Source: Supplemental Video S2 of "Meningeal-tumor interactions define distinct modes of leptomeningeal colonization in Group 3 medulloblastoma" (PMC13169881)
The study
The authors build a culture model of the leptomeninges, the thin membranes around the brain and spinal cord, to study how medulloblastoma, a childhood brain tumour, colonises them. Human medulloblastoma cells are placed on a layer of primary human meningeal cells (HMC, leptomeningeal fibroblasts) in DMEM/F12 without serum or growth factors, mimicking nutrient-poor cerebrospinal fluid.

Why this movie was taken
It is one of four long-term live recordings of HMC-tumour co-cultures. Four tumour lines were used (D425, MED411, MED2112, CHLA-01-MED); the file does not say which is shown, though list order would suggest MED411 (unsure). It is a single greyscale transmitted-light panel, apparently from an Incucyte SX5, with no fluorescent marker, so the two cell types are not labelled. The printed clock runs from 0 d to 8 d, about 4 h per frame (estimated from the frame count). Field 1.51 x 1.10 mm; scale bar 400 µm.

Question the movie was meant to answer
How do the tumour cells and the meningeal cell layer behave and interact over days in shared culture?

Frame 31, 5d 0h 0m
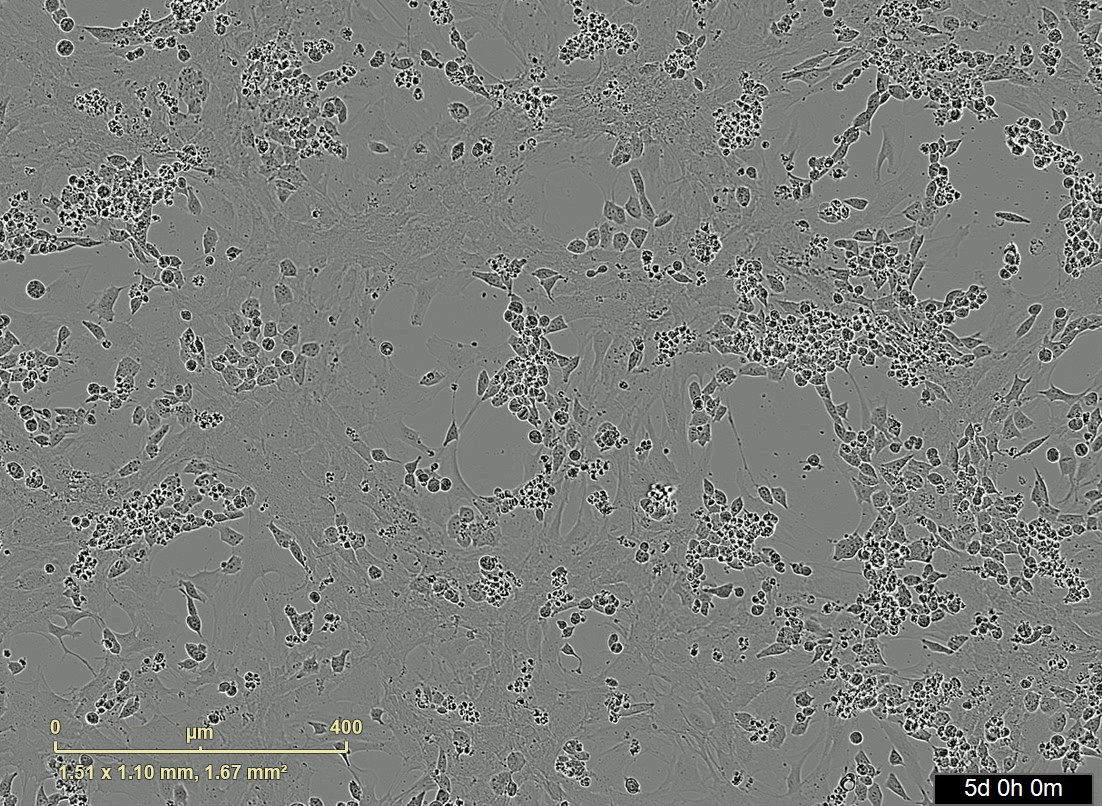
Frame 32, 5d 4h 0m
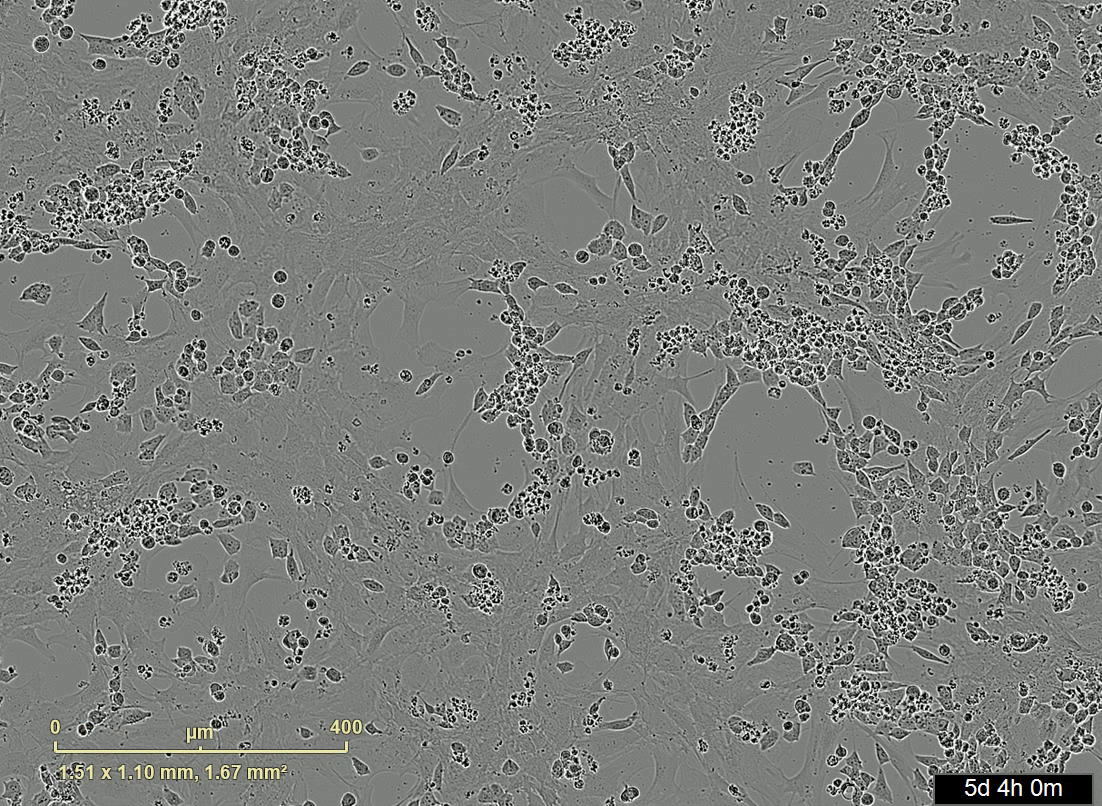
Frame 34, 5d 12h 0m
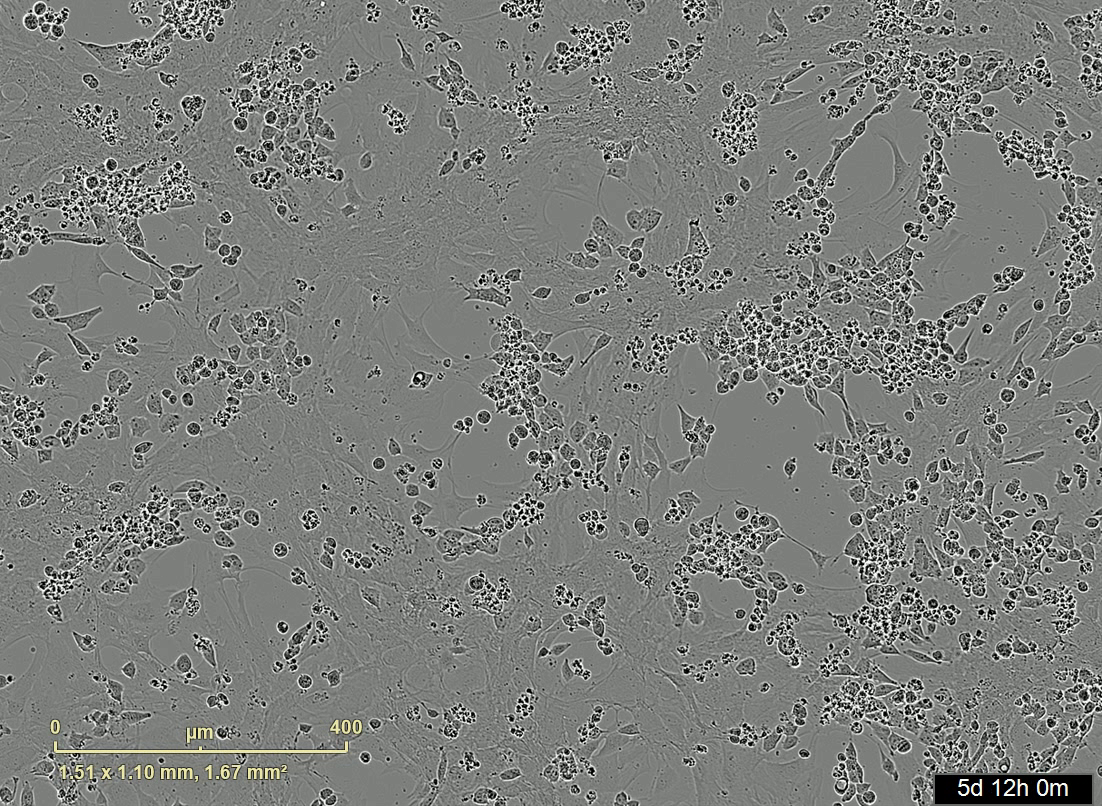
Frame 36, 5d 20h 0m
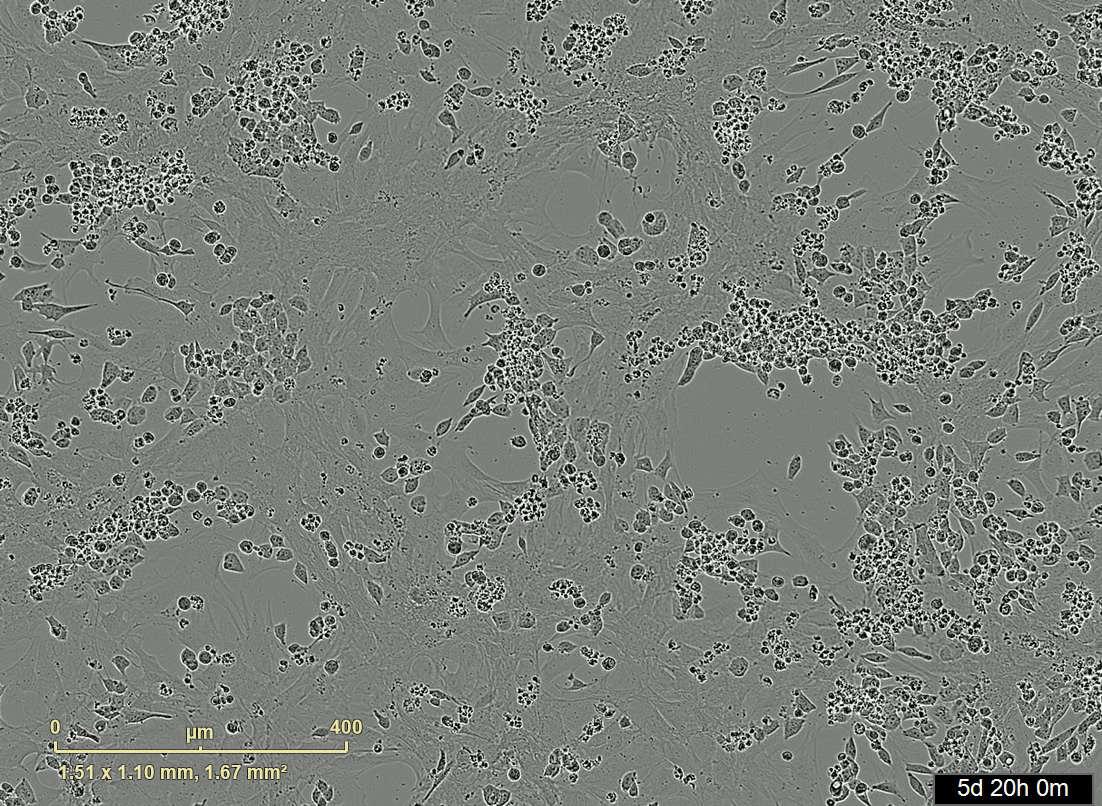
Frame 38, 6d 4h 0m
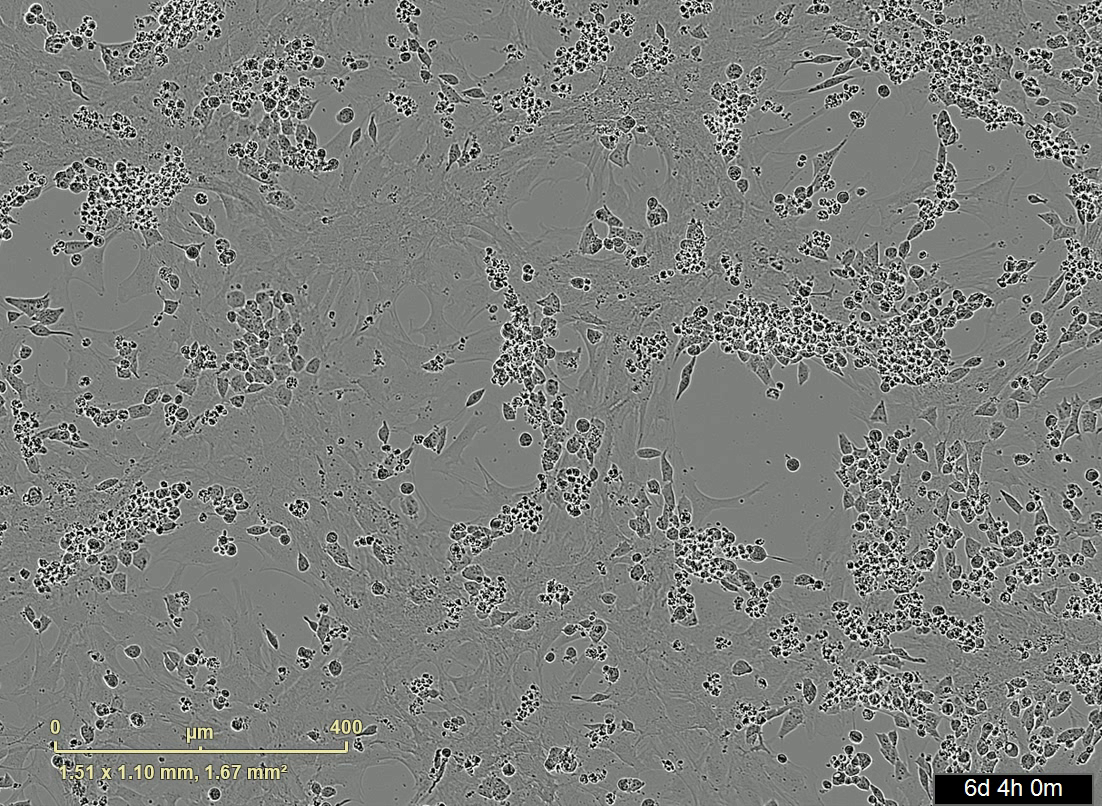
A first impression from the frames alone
Tumour-like cells stranded on the bare floor of the gap do not colonise it and take on a dying form. Seen: the large gap stays almost free of healthy-looking tumour cells for days although dense groups border it. The lone occupant alternates between knobbly and angular at 5d, becomes spindle-shaped and angular, then round with a bleb at 6d 4h, many-lobed from 6d 8h, and loosens into smaller bodies by 8d 0h. The few other bodies there are round or lobed. Earlier, tumour cells did stretch into gaps, especially at the far right. Inference: late in nutrient-poor culture, contact with fibroblasts or their matrix may be needed for survival or spreading, so the gap works as an unplanned within-well control. Some bodies may have been already damaged material that settled after plate handling.

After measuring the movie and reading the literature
Hole in meningeal layer stays nearly tumour-free
In one film a hole in the meningeal cell layer stays almost empty for its last two days and its 3-4 final occupants look dead, but so do about 31 of 39 isolated bodies on the cell layer, so the film cannot say that the hole itself kills tumour cells.

The claim that contact loss kills tumour cells in the gap is untested: it needs a tumour label, a death reporter, matched single-cell tracking and a fibroblast-free control, and the movie has none of these. What follows is description of one gap in one movie.

The emptiness is real. Object cover in a fixed gap-core ellipse was 30-44% at sampled frames up to 31, then 8.1% at frame 37 and 6-10% to the end, while the field read 40-49% over frames 25-49. The core emptied as the layer opened, so it was not simply never entered. Whether cells moved out, were carried out or detached was not tracked.

The lone occupant did not decline in one direction. It was flat or angular at frames 32-37, a smooth sphere at 38, lobed with a flat part at 39, two flat sheets with lobed bodies at 40, and lobed only from 41. So 1 of 1 tracked occupant was spread on the floor across about 32 hours. The sphere may be a division; 4 h sampling cannot tell. Thin fibroblasts also cross the floor.

At the end, 0 of 3-4 main-gap bodies look intact, or 0 of about 9 with the upper-right gap. On the fibroblast layer, by unblinded eye, about 30 of 59 isolated bodies looked intact at frame 31 and about 8 of 39 at frame 48. At that late rate, finding none intact has a chance of about 0.40 or 0.13. The direction fits the first reader's idea, but the counts do not separate it from general late death. Against my own reading, isolated bodies may over-represent dead cells. Some gap bodies first appear already lobed at image jumps (frames 39, 42-43), which suggests settled debris. One of three other movies has a late gap ending with 0 of about 5 bodies spread, but its layer was not scored.

The paper pictures near-empty gaps (Supplemental Fig. 3) and plots layer disruption, without discussing gap occupants. Its matrix experiment is the nearest controlled test: laminar lines spread on cell-free meningeal matrix with little caspase 3, but for 1-3 days, not 8 days of starvation. Starved cells are rescued by meningeal cells. In melanoma, conditioned CSF protects; in breast cancer, direct contact matters.

General late death with layer opening and settled debris is the simplest account, at about 60%. What is left as new is one tracked cell and a mismatch: the text says laminar cells spread along the exposed substrate, yet this gap stays nearly empty.

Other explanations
1) Contact with fibroblasts or neighbours is needed for late survival (about 20%). For: 0 of about 9 late gap bodies intact here, 0 of about 5 spread in Additional file 1; HMC rescue of starved cells (Fig. 2). Against: 1 of 1 tracked occupant was spread on the floor across 32 h; comparison with 8 of 39 on the layer does not discriminate. Needs tracking with a caspase reporter: not possible here.
2) The floor lacks adhesive matrix (about 5%). For: low cover. Against: that cell and fibroblasts spread on it; spindle cells sat in the upper-right gap at frames 31-33. Needs a matrix stain: not available.
3) All occupants were dead on landing (about 10%). For: bodies that arrive lobed at 39 and 42-43, and the lone one looked lobed at 29-30. Against: the lone one was flat at 32-37.
4) Other or mixed (about 5%).
Separate question for the lone cell only: division at frame 38 followed by death (about 40%). For: smooth sphere, then two flat sheets at 40. Against: one round frame, lobed material at 39; debris sticking to or taken up by a living cell fits too. Compatible with any of the above.

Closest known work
Nearest: the source PMC13169881 (opened): HMC support survival in starvation, and line-dependent spreading and death on cell-free HMC matrix. What it lacks, and all that is left: the fate of single cells in gaps late in co-culture, here n = 1 tracked cell. PMC11228800 (opened, passages): meningeal cells are required for melanoma survival in CSF, and conditioned CSF protects, so contact is not obligatory there; different tumour. PMC1143574 (opened, passages): breast cancer colony growth needs direct fibroblast contact and is lost across transwells; different tumour and serum-activated fibroblasts. PMC4891740 (opened, passages): IGF1 raises D425 adhesion to laminin, fibronectin and HMC; not a survival test in gaps. PMC7986745 and PMC4791261: title and opening only.

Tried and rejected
Automatic gap outlines: missed obvious gaps, so its zero readings mean nothing. Automatic floor-object finder: 0-3 objects per frame, missed visible ones. Gap-specific death: not demonstrated, not excluded. Floor that cannot be attached to: contradicted by one spread tumour-like cell and by fibroblasts. Naming the line from Supplemental Fig. 3: unresolved. Searches on anoikis and monolayer clearance: nothing closer.

